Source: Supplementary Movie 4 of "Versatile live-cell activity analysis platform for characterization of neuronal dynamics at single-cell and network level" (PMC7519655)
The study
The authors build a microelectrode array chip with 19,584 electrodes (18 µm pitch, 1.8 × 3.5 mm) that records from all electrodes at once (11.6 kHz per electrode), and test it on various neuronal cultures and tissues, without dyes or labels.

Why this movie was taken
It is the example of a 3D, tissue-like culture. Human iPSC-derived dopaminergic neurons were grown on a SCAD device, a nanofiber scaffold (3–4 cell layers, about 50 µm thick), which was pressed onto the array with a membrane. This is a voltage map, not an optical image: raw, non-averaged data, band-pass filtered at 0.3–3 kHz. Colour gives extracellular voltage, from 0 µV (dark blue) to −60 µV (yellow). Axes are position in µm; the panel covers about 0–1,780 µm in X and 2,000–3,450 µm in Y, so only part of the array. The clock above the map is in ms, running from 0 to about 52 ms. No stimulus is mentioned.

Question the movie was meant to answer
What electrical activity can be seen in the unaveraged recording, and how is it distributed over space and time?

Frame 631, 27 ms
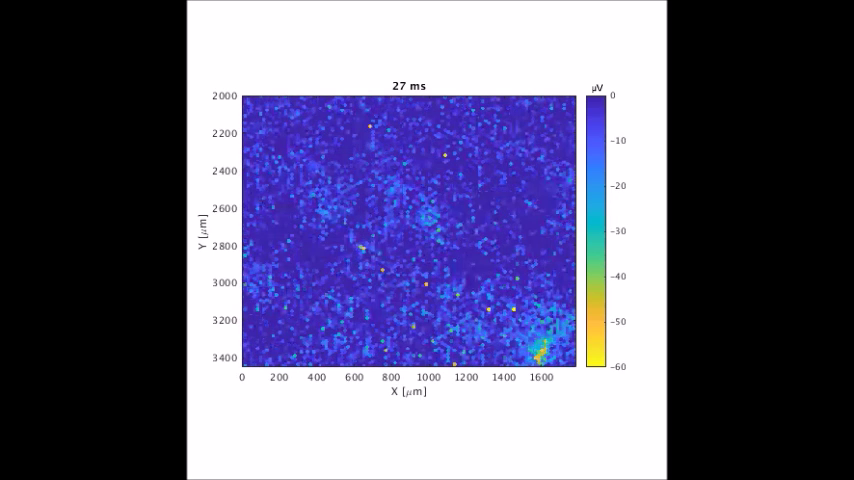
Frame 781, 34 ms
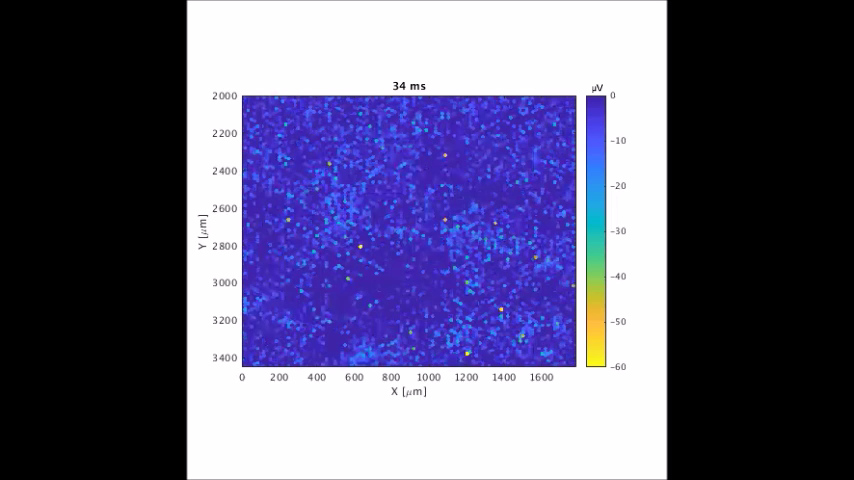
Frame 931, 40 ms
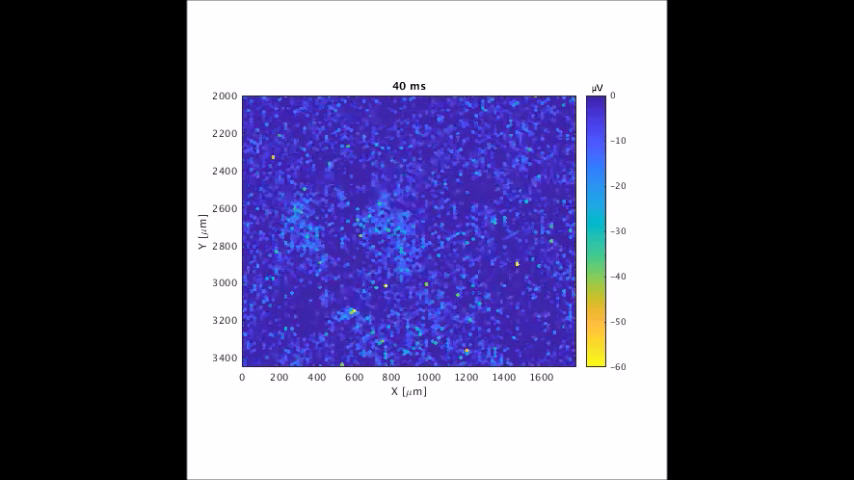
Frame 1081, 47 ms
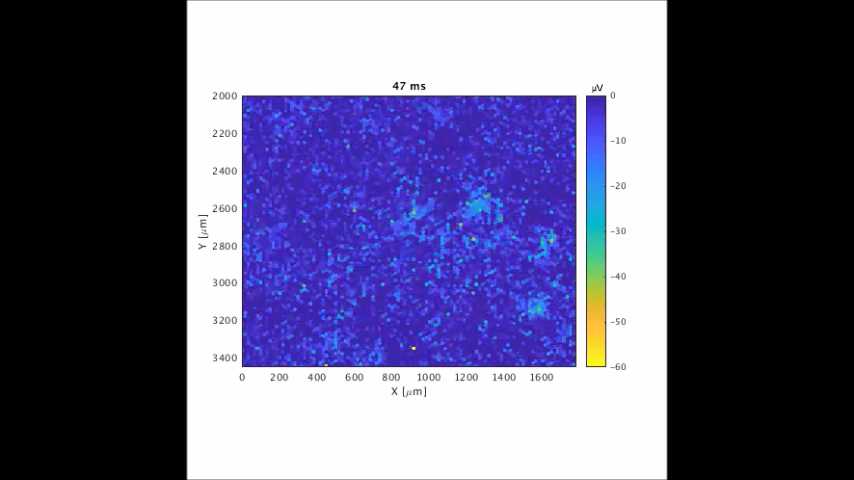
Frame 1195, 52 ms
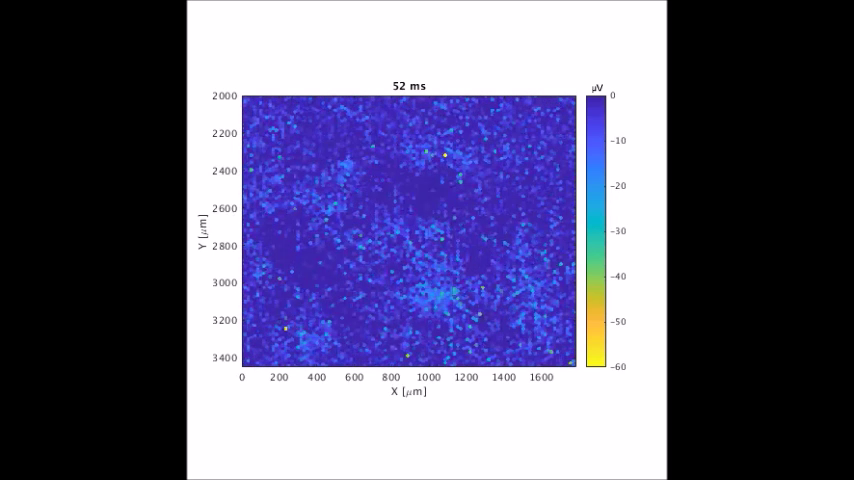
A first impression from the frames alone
A second compact spike may cross the main stream at about 0.2 m/s. Seen: a small patch sits near X 490 at 40 ms, a tight one reaching about −50 µV near X 590 about 0.4 ms later, and another near X 820 about 1.1 ms after that, all near Y 3150. If these are one event, it covers about 330 µm in 1.5 ms, at 0.21–0.26 m/s over both steps. The notes do not describe it. The compact spike of 10.7–15 ms also ran toward the outer edge, and its steps at frames 273 to 301 give about 0.2 m/s. Inference: there may be a distinct class of cross-stream axons that are thin, slow and close to the electrodes, perhaps growing free of the fibers or over them. Thinner unmyelinated axons are known to conduct more slowly. The link rests on three sampled frames.

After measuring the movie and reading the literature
One slow nerve spike crosses the main stream
In human neurons on a fibre scaffold, one electrical spike can be followed sample by sample for about 0.3 mm (probably 0.6 mm) across the direction most other spikes take, at about 0.22 metres per second, but the movie does not show that such spikes belong to a separate kind of nerve fibre.

The tests that would link this spike to a special class of axon either came out against it or cannot be run. Right-going events are not narrower than main-stream ones (p = 0.33, 4 against 40 tracks), and no staining, repeat firing or second scaffold recording is available.

What does hold is the sighting. The first reader guessed from three still frames that a compact spike crosses the main stream. At full rate the patch is present in all 20 stored samples from frame 921 to 959, one unbroken diagonal in the position-time plot. It moves toward higher X at 0.22 m/s near Y 3150 µm, with a nearly straight fit. The same path at other times, the reversed path and shuffled time order never give as strong a signal. This is one travelling action potential in one movie.

It probably began earlier. The trajectory leads back to frame 893, where a stronger patch climbs from the lower left at 0.44 m/s, turns near (205, 3140), and runs right at 0.41 m/s. Activity seems to divide near the turn, as at a branch. The join is weak: at frame 919 the signal is no deeper than that spot reaches 12% of the time, so a hand-over between two neurites remains possible.

Of 59 tracks longer than 150 µm, 40 go down-left at a median 0.32 m/s, 8 up-right, 4 right and 7 otherwise. The right-going four are slower on average (one-sided p = 0.028), but the groups were chosen after looking, one is badly tracked, and one runs at 0.31 m/s. Four of 40 main-stream tracks are as slow as the candidate. One other clean event, frames 245-365, crosses a full millimetre at 0.20 m/s and is among the narrowest. The candidate itself is not: across its path it has the median width, and only its along-path length is short, as any slower wave would show. It swells to 130 µm midway.

So an ordinary slow action potential taking a cross-stream route is seen. Thinness, closeness to the electrodes, growth off the fibres and branching are untested.

The paper mentions propagation along the membrane in this movie, without speed or direction, and its map shows stripes at more than one angle. Speeds of 0.2-0.3 m/s lie within the known spread, and the nearest paper, on the same scaffold, describes intricate neurites. Longer recording with averaging and axon staining would settle whether this is a slow branch.

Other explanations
1) A distinct class of thin, slow, shallow cross-stream axons (about 0.08). Tests needed: speed by heading, width by heading, width across the path, staining against fibres. Width came out against it: right-going against main tracks p = 0.33 (n = 4 and 40), and the candidate's across-path width, 99 µm, equals the median of all tracks; only its along-path length is short (90 µm; 6% of tracks shorter), as any slower wave of equal duration would give. Speed is weakly for it: right-going slower, one-sided p = 0.028 with n = 4, or 0.025 with the candidate left out (n = 3), categories chosen after looking, and one of the four (frames 223-271) a poor fit (79 µm residual) whose half-speeds are 0.40 and 0.11. The four net speeds are 0.18, 0.20, 0.30 (the candidate with its fast first part) and 0.31 m/s. Also for it: the 10.7 ms event has an across-path width of 81 µm, no track narrower; per-track width and speed correlate by blob area (rho 0.50) and weakly across the path (rho 0.28, p = 0.02; for tracks of 12 or more samples rho 0.27, p = 0.10). Staining cannot be tested.
2) Patches flaring in place (about 0.03): fails permutation and reversal.
3) Hand-over between two neurites near X 400-500 (about 0.25): dip at frame 919. Affects only the earlier half.
4) Noise, hot electrodes, compression (about 0.01): the quiet strip gives 0.013 detections per frame against 4.2 elsewhere.
5) Broad stream patches are several fibres firing together, so width does not report depth. Not excluded.

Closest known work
Nearest: PMC9768978 (opened), the SCAD device on a 26,400-electrode CMOS array. Same scaffold, fibres in one direction or two at 15 degrees; neurites of dispersed cortical iPSC neurons called more intricately developed; network propagation 0.14 m/s and axonal velocity in DRG neurons. It differs in averaging or using network delays, and no cross-fibre single spike appears in the passages read. PMC7612575 (opened): branch velocities 386 +/- 251 and 369 +/- 203 mm/s, the second from a dual-mode recording, so 0.2-0.27 m/s is within the known spread; spike-triggered averages. PMC10444024 (opened): cites 0.1-2 m/s for cortical axons and measures 0.46 m/s, tracking branches. PMC6742744 (opened): arbor mapping, 0.3-0.44 m/s quoted. What is left as new: one unaveraged cross-stream spike on this scaffold, with its path and speed.

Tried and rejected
Speed-width relation from blob area (rho 0.50): not accepted as evidence of depth, because area includes along-path length, which grows with speed, and three samples were averaged; measured separately it weakened, and track-level width against net speed gave rho 0.16, p = 0.23. Whole-movie search for straight horizontal movers: a poor null because real stream events score higher (the candidate is in the best 0.11%); replaced by shift, reversal and permutation. Extension past frame 961: too weak. Slowing as a special property: rejected, since 5 of 22 tracks change as much. Matching Fig. 3g to the movie by eye: not possible.

